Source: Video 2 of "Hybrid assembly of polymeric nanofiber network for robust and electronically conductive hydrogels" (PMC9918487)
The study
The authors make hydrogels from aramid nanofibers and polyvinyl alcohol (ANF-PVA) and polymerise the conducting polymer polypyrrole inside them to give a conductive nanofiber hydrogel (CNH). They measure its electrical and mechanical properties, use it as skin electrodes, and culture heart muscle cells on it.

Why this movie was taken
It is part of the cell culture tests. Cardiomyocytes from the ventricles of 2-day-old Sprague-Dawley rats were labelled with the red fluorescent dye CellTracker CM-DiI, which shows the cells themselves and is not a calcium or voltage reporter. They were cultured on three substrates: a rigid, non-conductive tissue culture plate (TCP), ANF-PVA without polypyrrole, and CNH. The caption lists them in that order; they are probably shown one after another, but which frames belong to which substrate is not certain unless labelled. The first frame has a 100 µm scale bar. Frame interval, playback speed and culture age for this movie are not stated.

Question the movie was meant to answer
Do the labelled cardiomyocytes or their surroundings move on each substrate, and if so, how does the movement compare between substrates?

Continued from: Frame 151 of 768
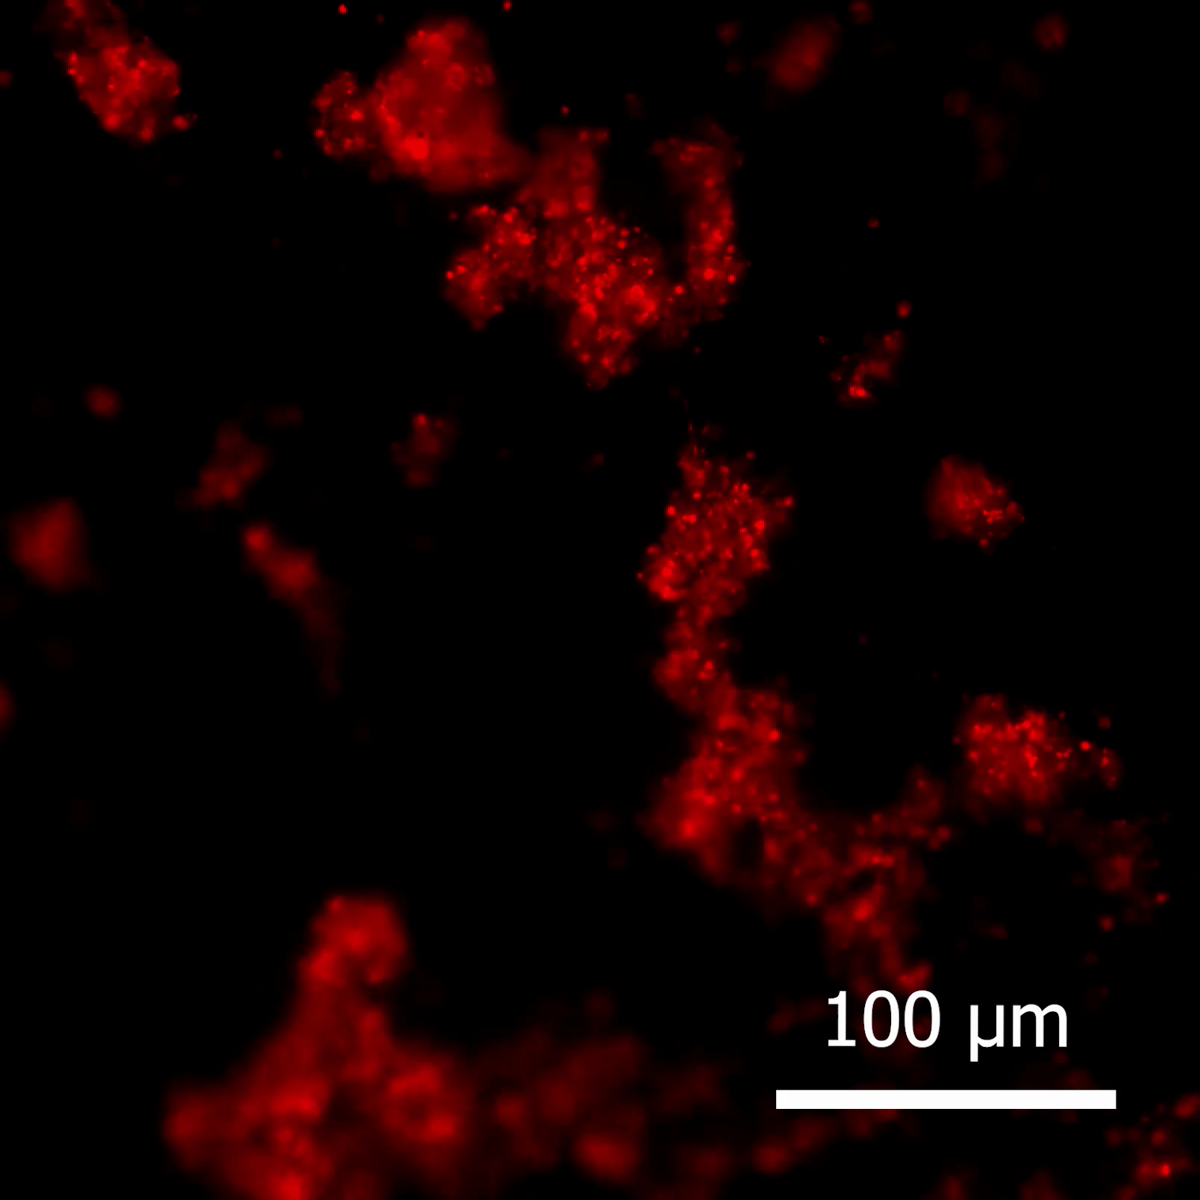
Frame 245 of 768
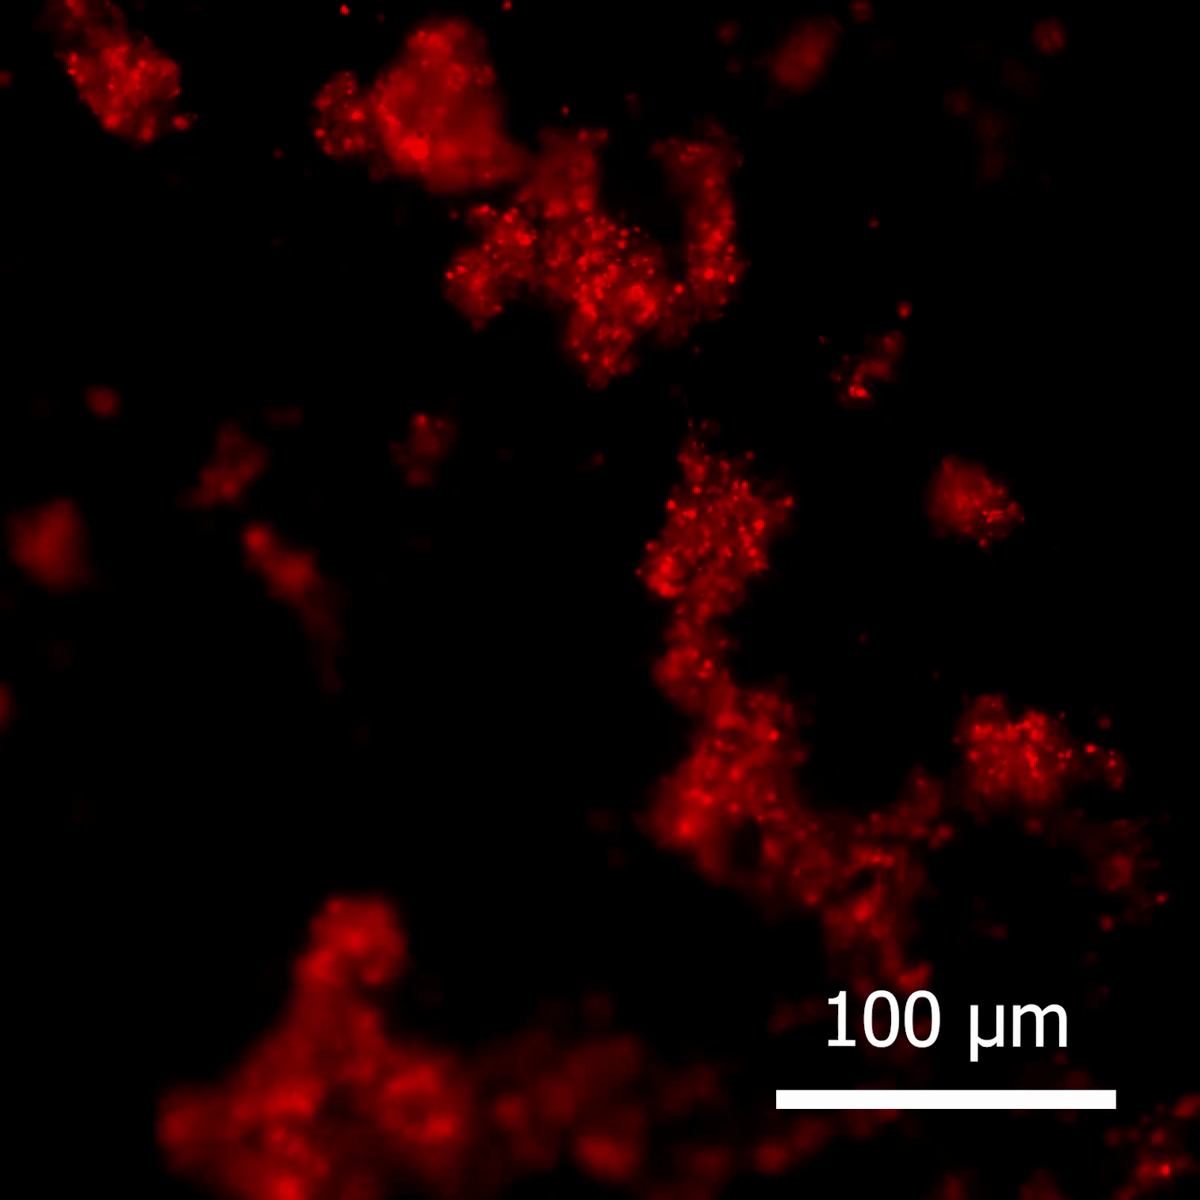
The aggregates on ANF-PVA are beating strongly and regularly. The free end of the long strand is drawn toward its middle and released about every 8 frames, a stroke of 1–2.5 µm. At the same moments the clump beside the strand is pulled toward it by about 1.4 µm and the large blurred aggregate moves by about 1–2.5 µm. Parts of the strand and clump move toward one another while isolated clumps in the same field stay put, so this is shortening muscle, not stage movement. Each stroke returns, so the shape is unchanged on average and two distant frames look alike.

The strand and the blurred aggregate beat almost in step, although dark gaps partly separate them. Thin or unlabelled cells probably link them electrically, or the gel passes strain between them.

The upper aggregate keeps another count: it contracts about every 14–16 frames, close to one beat for two of the strand's. A thin process reaches from the strand's free end toward it. One reading is a weak bridge that passes every second impulse, as in 2:1 conduction block; a slower pacemaker of its own is the alternative.

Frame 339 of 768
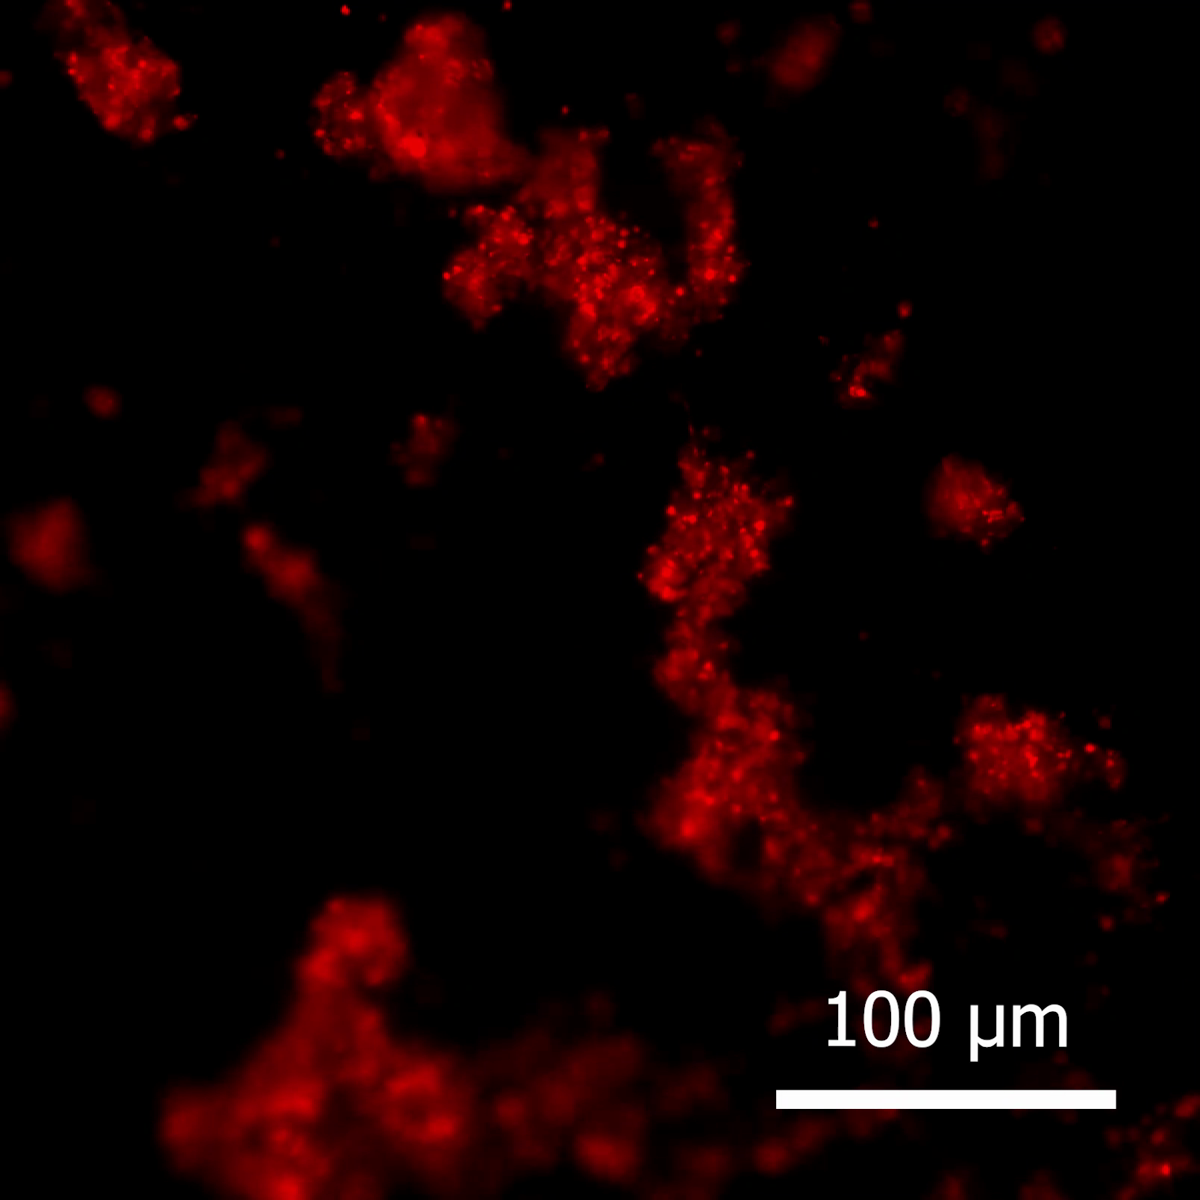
The strand, its neighbouring clump and the large blurred aggregate keep beating together on ANF-PVA, still about every 8 frames and with undiminished strokes of roughly 1–2.5 µm in the strand. Steady amplitude over a dozen beats means the cells are not fatiguing or detaching, and that the gel and the aggregate spring back fully each time. The position in any single frame only shows where in the beat it was caught.

The upper aggregate has changed its pattern. Its intervals now alternate irregularly between about 8–10 and 13–14 frames, so it follows more of the strand's beats than when it contracted at roughly every second one. Partial recovery of a marginal link fits this: if too little current crosses a narrow bridge, or the downstream cells recover slowly from each action potential, some impulses arrive too early and fail. That would make the two aggregates coupled rather than independent, though only electrical or calcium recording could prove it. Mechanical tugging from the strand could also add small movements to a self-paced aggregate and mimic an intermediate rhythm. The isolated clumps remain still.

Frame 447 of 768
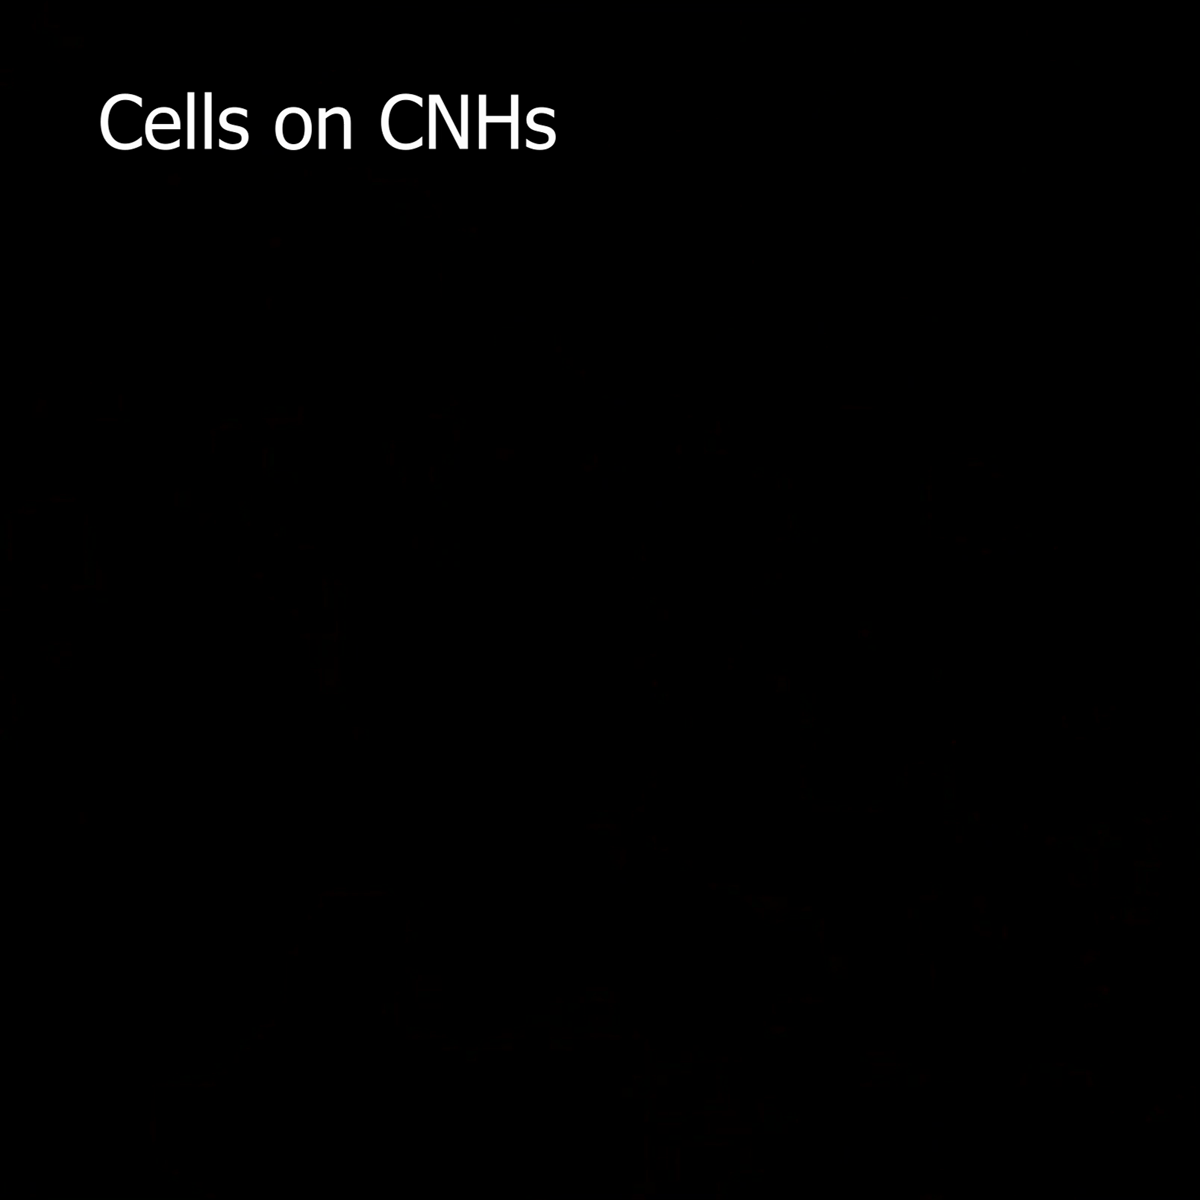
The ANF-PVA aggregates beat until their sequence ended. The strand, the neighbouring clump and the blurred aggregate contracted together about every 8 frames, with strokes as large as before. The upper aggregate now followed most of those beats at intervals of about 8–9 frames, with an occasional dropped one of 14–15. Over the sequence it thus went from about one contraction for two, through mixed intervals, to nearly one for one, while the leading rhythm slowed only slightly. This favours a weak but improving connection over an independent pacemaker. It also shows that cell contacts, perhaps with gel strain, can synchronise clusters without a conducting polymer.

A title card now introduces the CNH culture; no cells are on view, and the faint outlines are compression remnants of the ANF-PVA aggregates. Polypyrrole could help current pass between separated clusters, but it may also change stiffness and adhesion; polypyrrole–polycaprolactone films, for example, aided cardiomyocyte attachment (PMC11902469). More movement on CNH would therefore not by itself prove electrical coupling. Separated clusters moving in phase would be more suggestive, though gel strain could also link them.

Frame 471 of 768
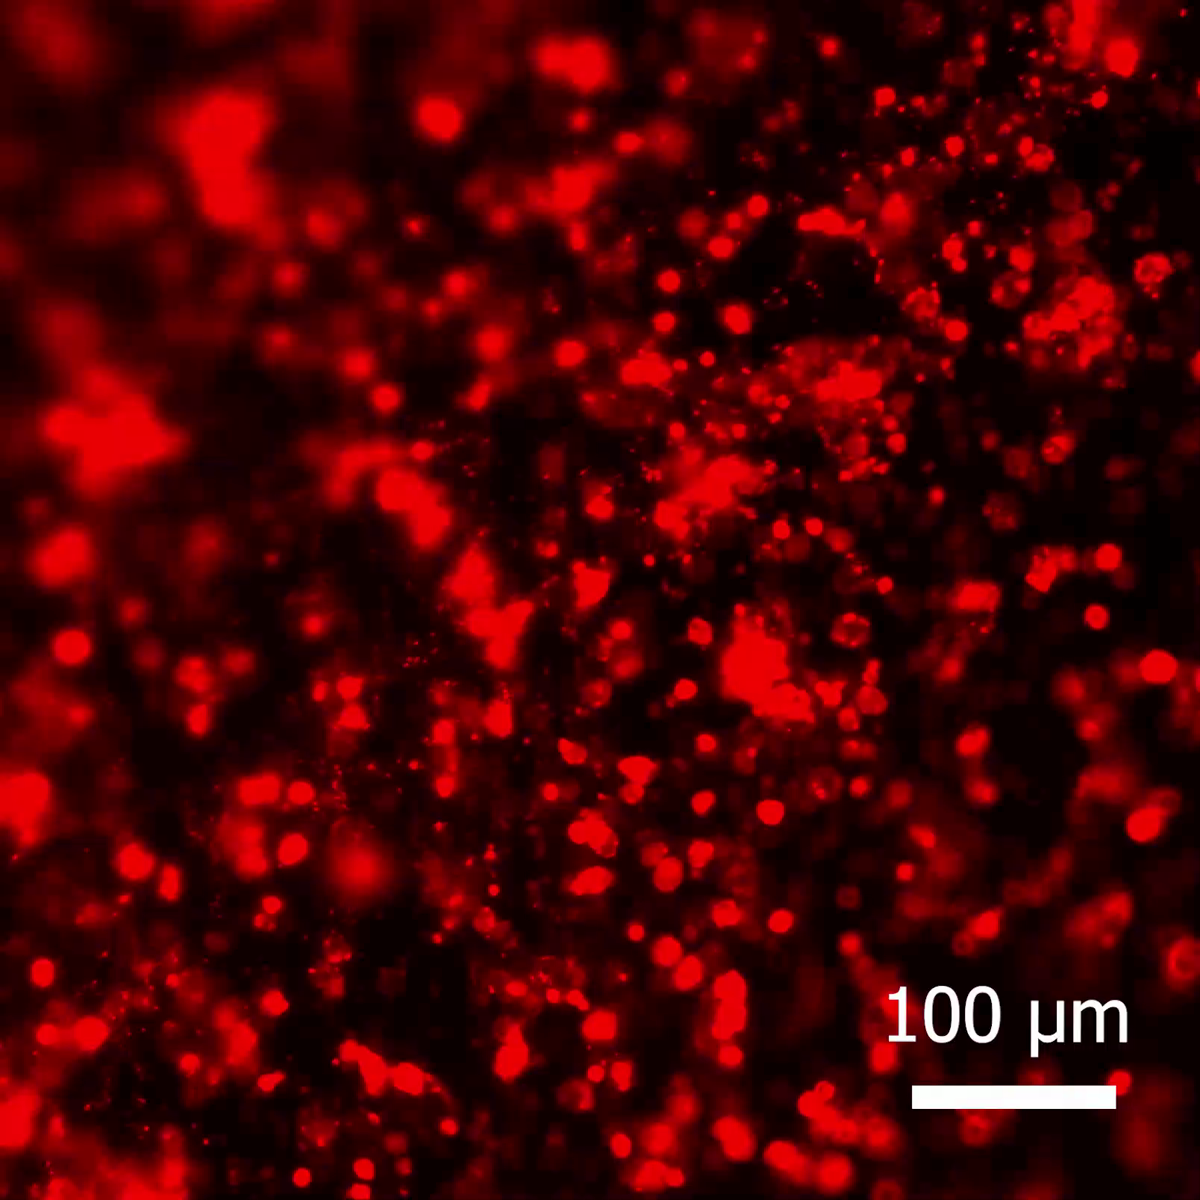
The cardiomyocytes presented as the CNH culture are far more crowded than those on ANF-PVA. Most are separate rounded bodies about 10-15 µm across, with irregular clumps up to roughly 60 µm and fine puncta between them. More cells may have been retained, since in other work polypyrrole's charge and roughness increase protein adsorption and adhesion, but heavier seeding or choice of field could do the same. Rounding argues against well-spread, aligned muscle. Some bodies have a bright, granular rim around a dimmer centre, probably CM-DiI in membranes and vesicles around an unlabelled nucleus, though blebbing, dying cells could look similar.

The cells lie at several depths, blurring progressively toward one corner, so the gel is probably tilted or uneven, or cells have piled up. Crowding shortens the gaps that current or strain would need to cross, and so complicates any comparison of conductivity. This first view cannot show whether the cells beat.

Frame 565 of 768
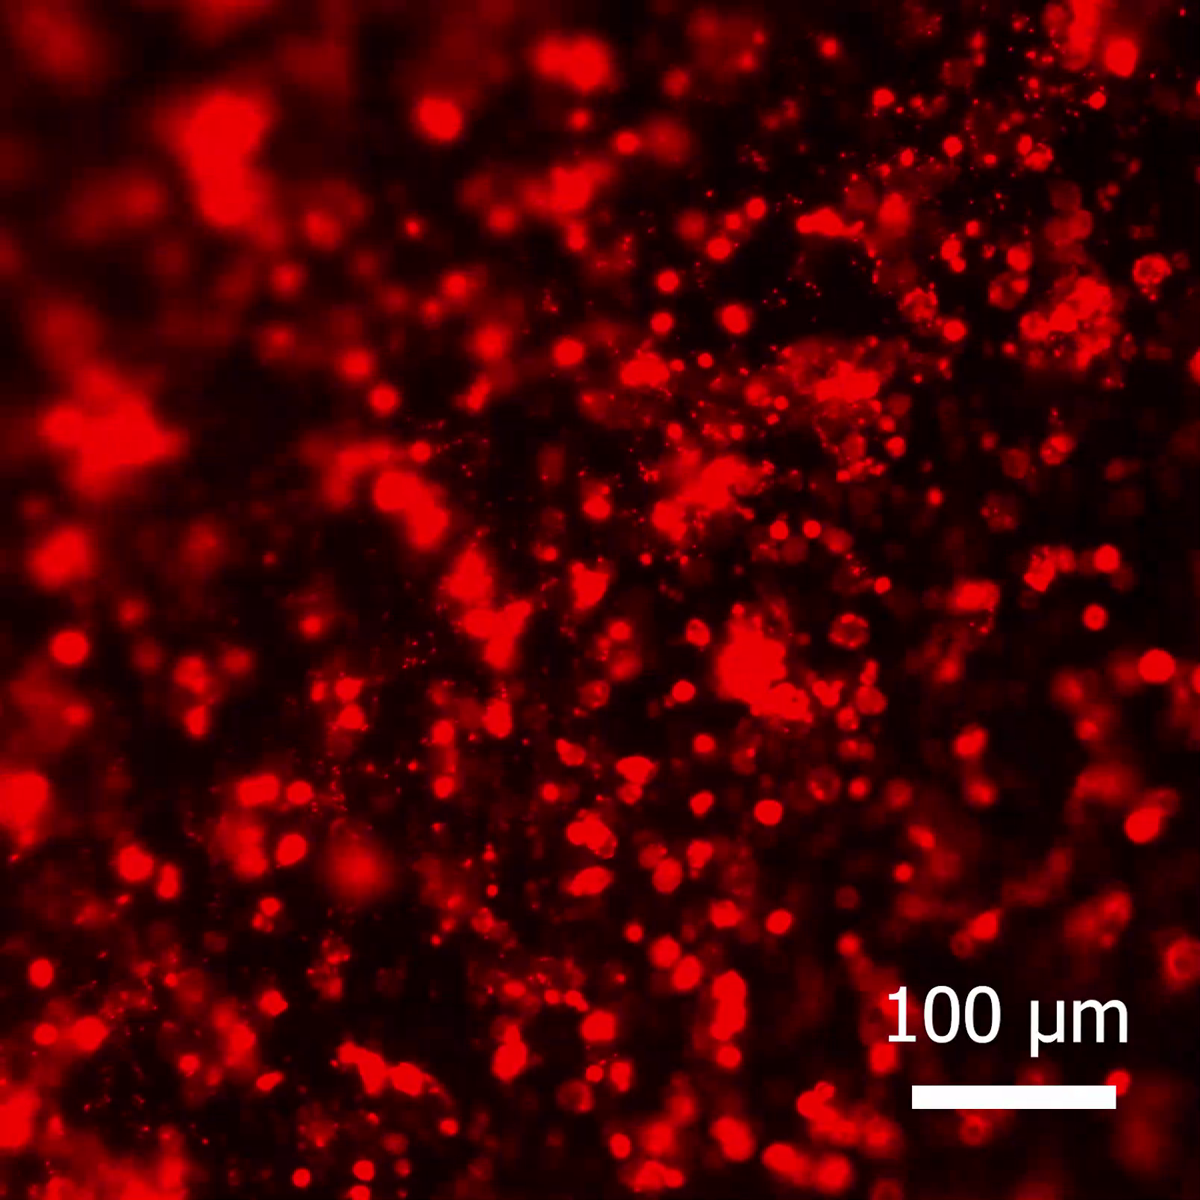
The crowded layer on CNH is in continuous, rhythmic motion. Nearly every body swings along the same line by about 1.4 µm and back, roughly every 10 frames, so the offset seen between two frames is just a moment in this cycle. Each swing is brief, with a longer rest between, which resembles a heartbeat. But all cells share one axis, with no centre they shorten toward, and the upper cells lead the lower ones by about a third of a cycle, with no delay from side to side. A twitch elsewhere could carry the gel like this. A delay so exactly parallel to the image rows also fits a faster vibration of the stage or dish, read line by line by the camera, so I would not call this shared swing contraction.

Beneath it lies a second rhythm that is harder to explain by vibration. Small patches scattered through the field twitch about every 8 frames by around 0.5 µm, a few by over 1 µm, in different directions but nearly in time with one another. These are probably cardiomyocytes contracting locally, as on the other substrates. Rounded bodies keep their shapes and places, so many may be passengers on flatter, less visible cells.

